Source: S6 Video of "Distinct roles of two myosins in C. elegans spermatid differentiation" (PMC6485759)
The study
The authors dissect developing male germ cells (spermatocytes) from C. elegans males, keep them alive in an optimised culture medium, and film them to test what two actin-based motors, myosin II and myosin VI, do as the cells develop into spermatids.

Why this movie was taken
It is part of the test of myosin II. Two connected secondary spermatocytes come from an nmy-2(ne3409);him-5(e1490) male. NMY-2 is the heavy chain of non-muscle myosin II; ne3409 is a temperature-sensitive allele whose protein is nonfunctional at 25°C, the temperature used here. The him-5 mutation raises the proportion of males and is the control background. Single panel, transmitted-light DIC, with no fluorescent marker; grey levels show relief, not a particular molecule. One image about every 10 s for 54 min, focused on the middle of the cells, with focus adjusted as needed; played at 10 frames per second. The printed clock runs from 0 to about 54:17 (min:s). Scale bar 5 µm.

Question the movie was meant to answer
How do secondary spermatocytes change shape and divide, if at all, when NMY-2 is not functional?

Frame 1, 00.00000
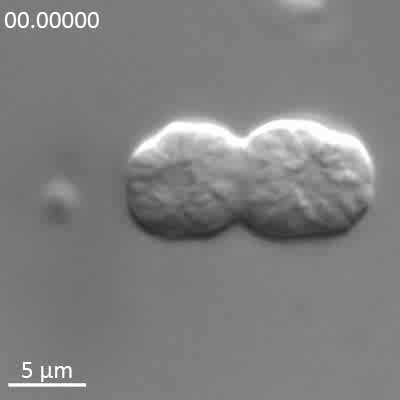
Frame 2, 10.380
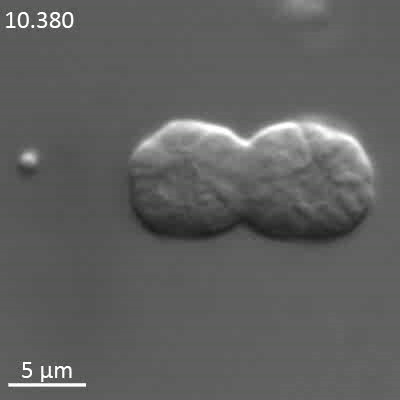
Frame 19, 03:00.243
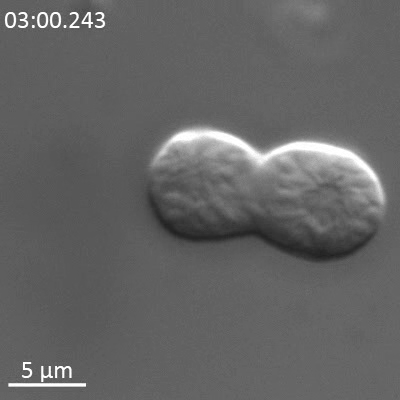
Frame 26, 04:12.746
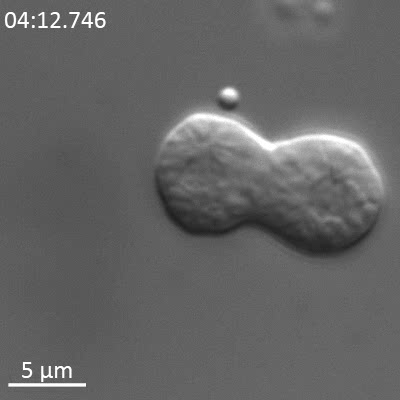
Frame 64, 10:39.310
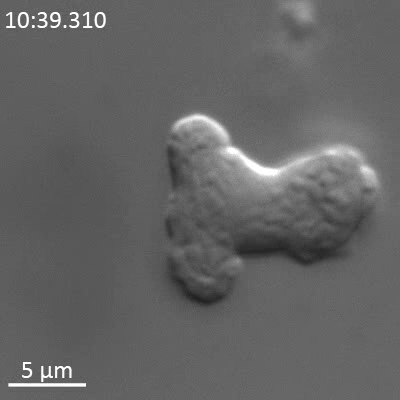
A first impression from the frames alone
The meiosis I neck stays open at about 5 µm for some 13 minutes, then its waist vanishes as the residual body forms. The neck neither closes nor widens clearly from 0:00 to 13:04, although its notches change shape. By 14:28 the waist is almost gone. A furrow without motor activity might be expected to regress steadily under surface tension. A stable plateau suggests something passive holds the neck, for example a septin/anillin ring or stiff cortex, and is dismantled when the cells switch to budding. That mechanism is inference. The 44 s clock gap and the rotation before 14:28 hide the actual transition.

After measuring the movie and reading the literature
Bridge between sister sperm cells lost during budding
In one pair of worm sperm-forming cells with disabled myosin II, the wide bridge between the sisters keeps its width for at least 10 minutes and then stops looking like a waist while the cells bud off sperm and the leftover cytoplasm becomes one body.

Two secondary spermatocytes from an nmy-2(ne3409) male begin this film joined by an unusually wide neck. The reader saw it hold for 13 minutes, then vanish behind a clock gap, and inferred a passive scaffold that budding dismantles. That scaffold could not be tested: no marker, no film of meiosis I and no 3D width were available.

The plateau is real in this one pair. The neck measured 5.98 ± 0.23 µm from 0:10 to 10:29, with almost no trend. Whether it then widens is unsettled. A mask measure rises to about 7 µm before the gap, while a tighter edge measure stays near 6. The notches flatten and the neck lengthens before the gap, and the central piece is about equally wide on either side of it. So no hidden collapse is needed. By eye, the waist goes because the lobes pass into budding spermatids. The lobe measurement does not show this: it includes the buds, and by it the waist first deepens.

Loss of the neck is not special to the mutant. It accompanied or followed budding in 5 of 5 budding pairs: three nmy-2 (S6, S9, S11) and two control (S1, S5). In the single double-mutant pair (S7), which does not bud, the neck stayed narrow for 35 min, by eye; whether it was an open bridge is not shown. S9 speaks against a general plateau: its neck measured 4.45 µm at first and 2.65 at 7 min before opening to 5.9, though mask blur may contribute.

The paper already says that residual bodies of connected cells fuse spontaneously and that NMY-2 is concentrated at the connection. Its figures show merged residual bodies in both genotypes at 25°C. Figs 3, S3 and S4, which include nmy-2 cells, were not opened because the calls ran out.

Worms were kept at 16°C and slides warmed for at least two minutes, so a meiosis I furrow stalled part-way could explain the wide neck; this is inference. A flat width does not demand a scaffold: lost myosin II should also lower the tension that drives regression, and inactive mutant myosin may remain. The same allele leaves larval germ-line organisation normal after 12 h, and worm germ-cell bridges carry anillin and septin.

Verdict: a real plateau in one pair with an ordinary ending. What remains is a lead, that the bridge opens only when budding proceeds. A bridge marker filmed from meiosis I in both mutants at one temperature would test it.

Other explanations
These concern what holds the neck before budding; they are not exclusive and none was tested.

(a) Passive scaffold (septin/anillin ring or stiff cortex), dismantled at budding: about 0.2. For: flat width, cusp-shaped notch, SiR-actin at the double-mutant neck at 0-20 min (S2B). Against: no anillin or septin marker; a plateau alone does not require a scaffold; S9 was not flat.

(b) Low cortical tension without myosin II, so little drives regression: about 0.35. For: lobes in S6 look rough and unrounded. Against: S9 and S7 cells are round. Tension not measured.

(c) Residual or crosslinking ne3409 myosin at the neck: about 0.25. Controls concentrate NMY-2 there and ne3409 is a substitution, L981P. No NMY-2 marker in the mutant.

(d) Waist loss is a tilt artefact: about 0.1. Notches flatten before the gap and the width matches across it, but one plane cannot exclude it.

(e) The neck is contact between touching cells, not an open bridge: about 0.03 in S6, where texture is continuous; more likely, and not excluded, in S7.

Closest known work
Nearest: PMC6485759 (source, opened): same cells; reports connected secondary spermatocytes, NMY-2 at the connection and spontaneous residual-body fusion. Left as new: only a neck-width time course in one nmy-2 pair, and the timing of neck loss against budding.

PMC8339912 (opened): in the same allele, nmy-2(ne3409), primordial germ line organisation in L1 larvae was no different from control after 12 h at 26°C. Same: a germ-cell bridge outlasts the ts shift. Differs: another stage, an already stable bridge; the authors report that effective perturbation was hard to achieve there.

PMC9669650 (review, passages opened): worm rachis bridges carry actin, NMY-2, ANI-1/ANI-2, UNC-59 and centralspindlin; let-502 depletion enlarges bridges. Makes a scaffold plausible; passages read do not cover worm spermatocyte necks.

Abstract or listing only: PMC6224597 (actomyosin corset of the rachis), PMC6056237 (CYK-4 in closing oocyte bridges), PMC6857588 (motor-dead NMY-2 fails in embryonic cytokinesis).

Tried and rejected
- Global shortest-chord search: jumped to bud necks after frame 63; replaced by a local search.
- Frame 66 (3.28 µm) and other chords below 4 µm, from broken masks, left out of the slope fits; the frames 66-74 means in a check (5.44, 5.84) still include them.
- First-draft claims that the plateau ends at about 11:30 and that the neck widens by 10-20%: withdrawn to 'not settled', because mask and edge measures disagree by about 1 µm.
- Gradient segmentation of the S5, S7, S9, S11 transmitted-light panels failed. S5 and S9 widths come from GFP masks; S1, S7, S11 are by eye.
- NMY-2 enrichment at the S5 neck after residual-body formation: the automatic measure came out against it (neck rim 17-22 against other rim 26-31 for frames 58-122), although the images look enriched. No claim rests on it.
- 'The gap hides the transition': rejected.

